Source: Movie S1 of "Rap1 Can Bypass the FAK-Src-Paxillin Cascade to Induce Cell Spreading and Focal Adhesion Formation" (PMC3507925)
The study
The authors replate human A549 lung carcinoma cells that stably express Epac1 (A549-Epac1) onto glass coated with the matrix protein fibronectin, film them live, and measure cell area, edge movement and shape over time. They test what the small GTPase Rap1, switched on through Epac1 by the drug 007, and the kinases Src and FAK do in cell adhesion and spreading.

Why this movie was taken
It is the basal condition, with no 007 and no inhibitor, to be compared with drug-treated cells. Cells were trypsinised, kept in suspension for 1 hour, then plated on fibronectin. The cell expresses GFP-Lifeact, which labels filamentous actin; it is shown in greyscale, brighter where there is more signal. Single panel, widefield epifluorescence, 63× objective, cropped to one cell. One frame every 5 min; the printed clock gives time after plating, from 30 to 210 min (37 frames). Scale bar 10 µm.

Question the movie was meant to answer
How do the area, edge and overall shape of an unstimulated cell behave over time after it is placed on fibronectin?

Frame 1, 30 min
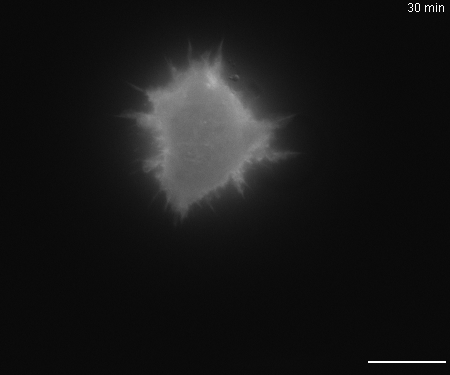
This A549 lung carcinoma cell has attached to fibronectin and is partway through rebuilding the adhesions and actin cytoskeleton it lost on trypsinisation. In adherent cells generally, integrins (mainly α5β1 and αv types) bind fibronectin and couple through talin and vinculin to actin. Src and FAK signal from these sites to Rac and Cdc42, driving Arp2/3- and formin-based protrusion, while myosin II pulls back on the same links. Spreading therefore depends on whether protrusion and new adhesion outpace contraction. Rap1 strengthens integrin adhesion. Without 007 its activator Epac1 should be largely idle, but Rap1 itself need not be: attachment triggers Src-family phosphorylation of Cas, which recruits Crk (PMC10435235), and Crk with tyrosine phosphorylation activates another Rap1 activator, C3G (PMC9896810). This cell therefore shows what integrin signalling achieves without added Epac1 stimulation: whether area grows steadily or the edge fluctuates, and whether the cell polarises.

At 30 min the cell is spread over only about 18 by 19 µm, a little over 200 µm², with an angular outline whose concave stretches between corners suggest that it is held at a few sites under tension. Lifeact marks F-actin in a ragged margin and in spikes several micrometres long around most of the perimeter, probably filopodia probing the matrix, although a single frame cannot exclude retraction fibres. No broad lamellipodium, stress fibres or single dominant front is evident, though widefield haze from the still thick body could hide fine bundles.

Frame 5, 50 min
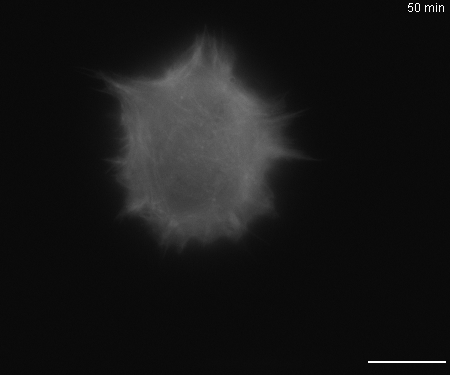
The cell spreads quickly for about 15 min, then its edge becomes a contest between protrusion and contraction. Between 30 and 40 min, F-actin spikes lengthen around much of the margin and thin lamella fills many of the gaps between them. This supports the earlier filopodial reading for many spikes and fits Arp2/3-driven protrusion onto newly bound fibronectin. The cell adds roughly 40–60 µm² every 5 min up to 45 min and withdraws almost nowhere; by 50 min it spans roughly 23 by 26 µm.

From 45 min the net gain slows sharply because withdrawals begin to offset advances. One broad, ruffled corner has narrowed into a long point, and a wide fan on the opposite flank partly withdraws, leaving spikes that are probably retraction fibres. The concave edge beside the point is now lined by an actin bundle, and fine fibres cross the body, suggesting that myosin II is tensioning the cortex between adhesions. The cell looks dimmer, but its total Lifeact signal stays within a few per cent, so this reflects a thinner, flatter cell rather than actin loss or much bleaching. No single front dominates yet.

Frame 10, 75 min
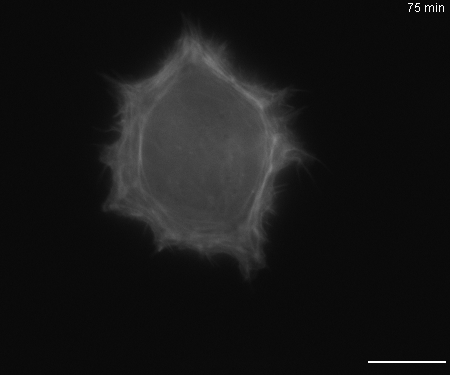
The cell converts its scattered cortical actin into a nearly closed ring of contractile-looking bundles, and renewed protrusion advances beyond it. By 60 min, loose parallel fibres along one flank have consolidated into a straight bundle strung between two corners, as expected of a cable under tension between adhesions. Similar bundles form on the opposite flank by 70 min, while the centre loses most of its fine fibres. Myosin II probably gathers and aligns these filaments, though neither it nor adhesions are labelled, and the thick body's rim or a focus shift may sharpen the ring.

From 65 min, thin lamella fills the concave edge outside its earlier bundle, leaving that bundle internal. Spikes lead protrusion at two sites: one extends at the lower right at 55 min, another at the top at 60 min, and within 5–10 min lamella has followed each into a new corner, the upper one a pointed apex. This strengthens the filopodial reading. Meanwhile the older long point shortens and a broad fan narrows. The cell gains roughly a fifth in area, nearly all between 55 and 65 min, reaching about 24 by 32 µm including corners, through uneven gains and losses around the edge and still without a stable front.

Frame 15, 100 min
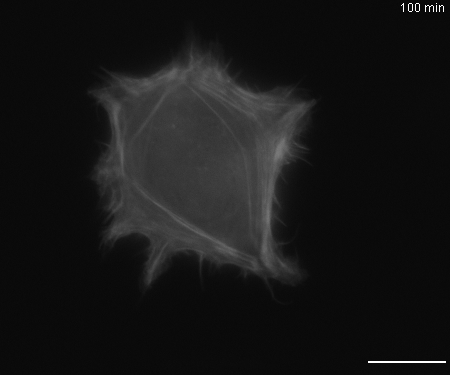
The cell rebuilds its rounded actin ring into straighter cables strung between corners, so its outline becomes more polygonal as tension is redistributed. Loose curved fibres along the lower margin merge by 85–90 min into one nearly straight bundle ending at a corner that has just pushed outward. Their persistence as discrete lines running into corners argues against the ring being merely a focus effect. Myosin II probably straightens the bundles, with integrin adhesions resisting at the corners.

Lamella advances beyond the right flank's bundle, and parallel fibres then assemble outside it. By 100 min the strongest cable lies near that edge and the older one has thinned inside, which suggests that the load has moved to newer adhesions. On the same side, a long spike at 90 min gives way to a pointed corner. The upper point, by contrast, draws back, mainly after 95 min. Overall span hardly changes and area probably gains only modestly, with several competing corners and no stable front.

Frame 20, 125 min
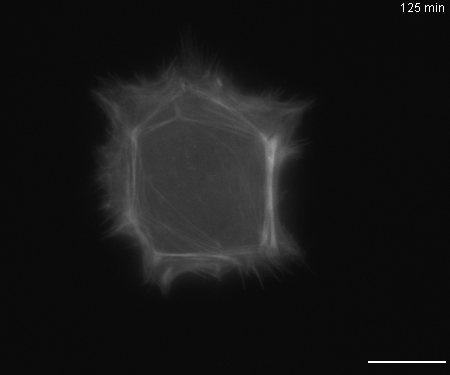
The cell replaces its lower diagonal cable with a new one nearer the edge, repeating the handover seen earlier on the right flank. From 105 min an actin bundle lines the concave lower edge and strengthens by 110–115 min as the diagonal thins. It then straightens, with lamella advancing beyond it. Because neighbouring bundles brighten, bleaching cannot explain the diagonal's loss; it was probably unloaded and disassembled. On the right, parallel fibres merge into one compact cable beside an edge that gains almost no lamella, while upper bundles meet at a Y-shaped node, as expected of cables pulling on one another.

Protrusion keeps moving around the edge. A pointed lamella pushes out from the top by 110–115 min, while both upper corners pull in; as it withdraws, those corners extend again by 120–125 min. Limited actin or membrane tension could couple them, but this is a guess. The internal frame is now more orderly, yet overall span barely changes and no lasting front forms.

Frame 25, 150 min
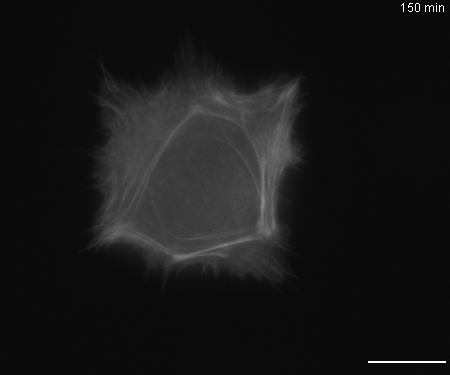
The cell briefly commits protrusion to one apex, then loses it and returns to a four-cornered shape, so it still fails to keep a front. From 130 to 140 min, lamella fills the space among the spikes at the top while the upper-left corner recedes, making the cell almost triangular. By 145 min the apex is withdrawing past faint spikes, probably retraction fibres, and lamella refills both upper corners. The actin node beneath it moves inward about 3 µm by 150 min, suggesting that its adhesions yielded to contraction.

The contractile frame follows the changing corners. A new lower-left corner becomes the anchor for oblique bundles running toward the apex, while the upright left cable fades within about 10 min. The lower edge hands over to a more peripheral cable, and the compact right cable splays into fibres reaching the renewed upper-right corner. Fresh lamella also spreads at lower right, yet overall span barely changes.

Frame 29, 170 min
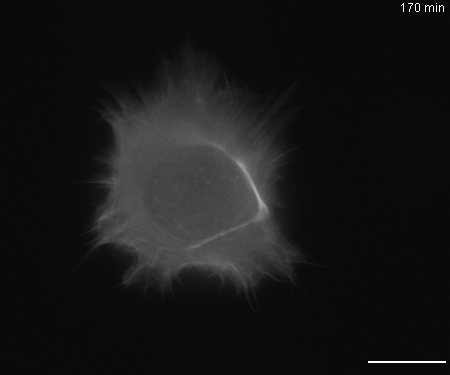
The cell takes apart most of its actin frame, gathers what remains into a single cable along one flank, and then loses the anchor at that cable's upper end too. By 160 min the lower-left corner has pulled in, leaving a spiky margin, and the oblique left bundles have nearly gone. The splayed right fibres meanwhile merge into the brightest, straightest cable so far, consistent with load shifting to the remaining adhesions. Its brightening argues against bleaching, although a focus change could exaggerate the loss on the left.

The left flank then recovers: at 165 min lamella and spikes spread outward again along most of it, while the top and upper-right edge give ground. Between 165 and 170 min the upper-right anchor disappears, and the cable becomes a shorter arc close around the cell body. Long spikes remain beyond it, probably retraction fibres; adhesion release or anchor disassembly under myosin tension would explain this. The lower-right node hardly moves as its cable collapses, but is left well inside the margin as lamella advances past it and past the lower cable, where a faint new arc lines the concave edge.

The apex meanwhile refills at 155 min, narrows, withdraws by 165 min and broadens again by 170 min. Area dips by about a tenth at 160 min and has largely recovered by 165 min, with no lasting front.

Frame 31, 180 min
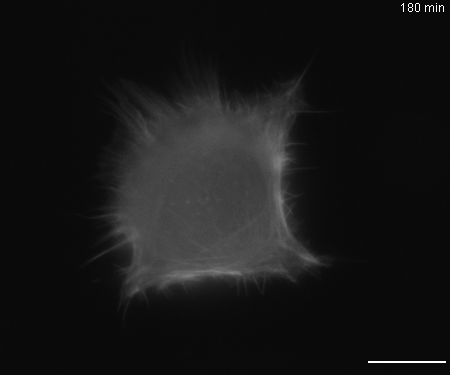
The cell rebuilds its contractile frame at the periphery of its right and lower flanks, repeating the inside-to-outside handover on two sides at once. By 175 min the inner cable and its lower-right node are dimming, while a new arc lines the concave right edge and ends in a drawn-out, F-actin-rich lower-right corner. Over the same 5 min, lamella fills the lower concavity and parallel fibres assemble there. By 180 min these have become a straight, bright cable reaching toward the lower-left corner, and only faint traces of the old frame remain. The inner cable was probably unloaded as new adhesions took up the tension, though a focus change could exaggerate its fading.

The lost upper-right corner returns among the spikes left behind, so that flank's failure was temporary. Meanwhile the apex and especially the upper-left margin withdraw, leaving long, probable retraction fibres. These losses roughly offset the gains, making the cell squarer without clearly enlarging it or establishing a front.

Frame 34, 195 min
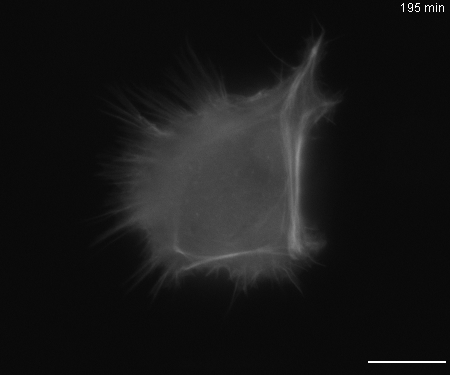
The cell reinforces the actin cables on its right flank, and probably its adhesion there, while the opposite side loses its anchors. At the upper-right corner an F-actin spike lengthens by about 5 µm by 185 min and a second point forms beside it. By 190 min thin lamella webs the gap, and by 195 min bundles from the flank cable fork into both points. Spikes here behave as filopodia that precede lamella and then probably load-bearing adhesions; in fibroblasts on fibronectin, filopodial adhesions overrun by a lamellipodium likewise mature and join newly formed peripheral stress fibres (PMC4167701). The cable changes from an arc to a nearly straight double bundle as it moves outward about 3 µm mid-flank, although its lower-right end pulls in.

At the lower left, an upright bundle and the lower cable meet at a sharp corner at 190 min. Within 5 min that node slips inward about 4 µm, the cable end splits and the upright bundle fades, suggesting that adhesions yielded to contraction. The apex refills at 185 min but then withdraws, leaving spikes that are probably retraction fibres. The cell is now lopsided, but gains and losses roughly balance, and whether this asymmetry lasts is open.

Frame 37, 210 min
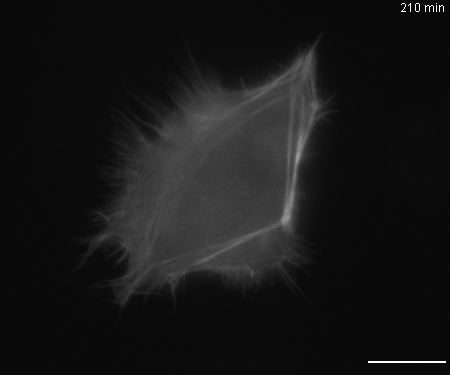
The cell re-anchors its failed lower-left corner and ends stretched diagonally between that corner and the upper-right one, now about 1.5 times as long as wide. By 200 min lamella fills in among the spikes there; by 205 min F-actin bundles converge into an extended corner, and by 210 min fine fibres curve along the left flank from this corner toward the upper right. New adhesions probably let myosin II align them.

The lower-right node yields, jumping about 3 µm inward mainly between 200 and 205 min. It moves toward the pull of the right and lower cables it joins, yet stays bright and compact, suggesting that its anchorage slipped while the cables stayed connected. Lamella spreads outside it, then becomes ragged. The upper-left apex refills by 205 min and withdraws again by 210 min.

The strongest cable therefore stays on the right, but the asymmetry becomes late elongation without a lasting front. Since 100 min this unstimulated cell has gained almost no net area, remaining near 600 µm² as local advances are repeatedly offset by retractions; what has changed is its shape.

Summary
This lung carcinoma cell spreads by pitting actin-driven protrusion and new fibronectin adhesion against contraction, probably by myosin II; neither myosin nor adhesions are labelled. At 30 min it is small and spiky. Lamella fills the gaps between its spikes and it spreads fast until 45 min, and by 60–75 min Lifeact-marked F-actin has gathered into a nearly closed ring of bundles. From 85 min the ring straightens into cables strung between corners, which presumably hold adhesions. Lamella then advances beyond a cable, a new one forms nearer the edge and the inner one fades (85–100, 110–125 and 175–180 min). Corners also fail: the lower left by 160 min and again by 195 min, the upper right by 165–170 min. Each leaves probable retraction fibres and each returns. From 185 min the strongest cables lie on the right flank, and by 210 min the cell is stretched diagonally. Without 007, integrin signalling with whatever basal Rap1 activity it evokes is enough for this cell to adhere and spread, but not for stable extension.

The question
The unstimulated cell's area more than doubles, from a little over 200 µm² at 30 min to about 500 µm² at 75 min, fastest in the first 15 min of filming. It reaches about 600 µm² by 100 min and then stays near that level, with a dip of about a tenth at 160 min and ending near 620 µm². The edge never settles: from 100 min the cell withdraws from about 7% of its area every 5 min and regains about as much elsewhere, most clearly at the apex (130–150 and 185–210 min). The outline passes from compact and spiky to polygonal (75–100 min), nearly triangular (140 min), four-cornered (150 and 180 min) and diagonally elongated (210 min), with no lasting front. By comparison, the 007-treated cell of companion Movie S2 reaches about 1,050 µm², withdraws from only about 3% per 5 min and stays nearly round, while a second unstimulated cell (Movie S3) also keeps changing outline. The movie answers the question clearly for this cell, but only partly for the condition: single cells differ, and the first 30 min are absent.

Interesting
First, actin cables are replaced from outside (85–100, 110–125 and 175–180 min). New peripheral adhesions may take over the load, so that the inner cable disassembles; in other human cells, stress fibres not under tension are taken apart by cofilin (PMC4714978). The sequence is well supported, since a neighbouring cable strengthens as the old one fades, the cause less so. Imaging paxillin and myosin light chain with traction forces, then cutting a cable by laser, would test it.

Second, the lower-right node moves about 3 µm inward at 200–205 min yet stays bright and joined to its cables. The adhesion may slide, or the node may detach from it and remain a cable junction. The movement is clear, but its mechanism is not; TIRF of paxillin with Lifeact would separate these.

Third, lost corners regrow among the spikes left behind (upper right by 180 min, lower left at 200–205 min). Residual fibres may guide re-spreading, as they do for daughter cells after division (PMC7614879). Confidence is moderate to low, since regrowth there could be chance; membrane and integrin labelling, or severing the fibres, would test it.

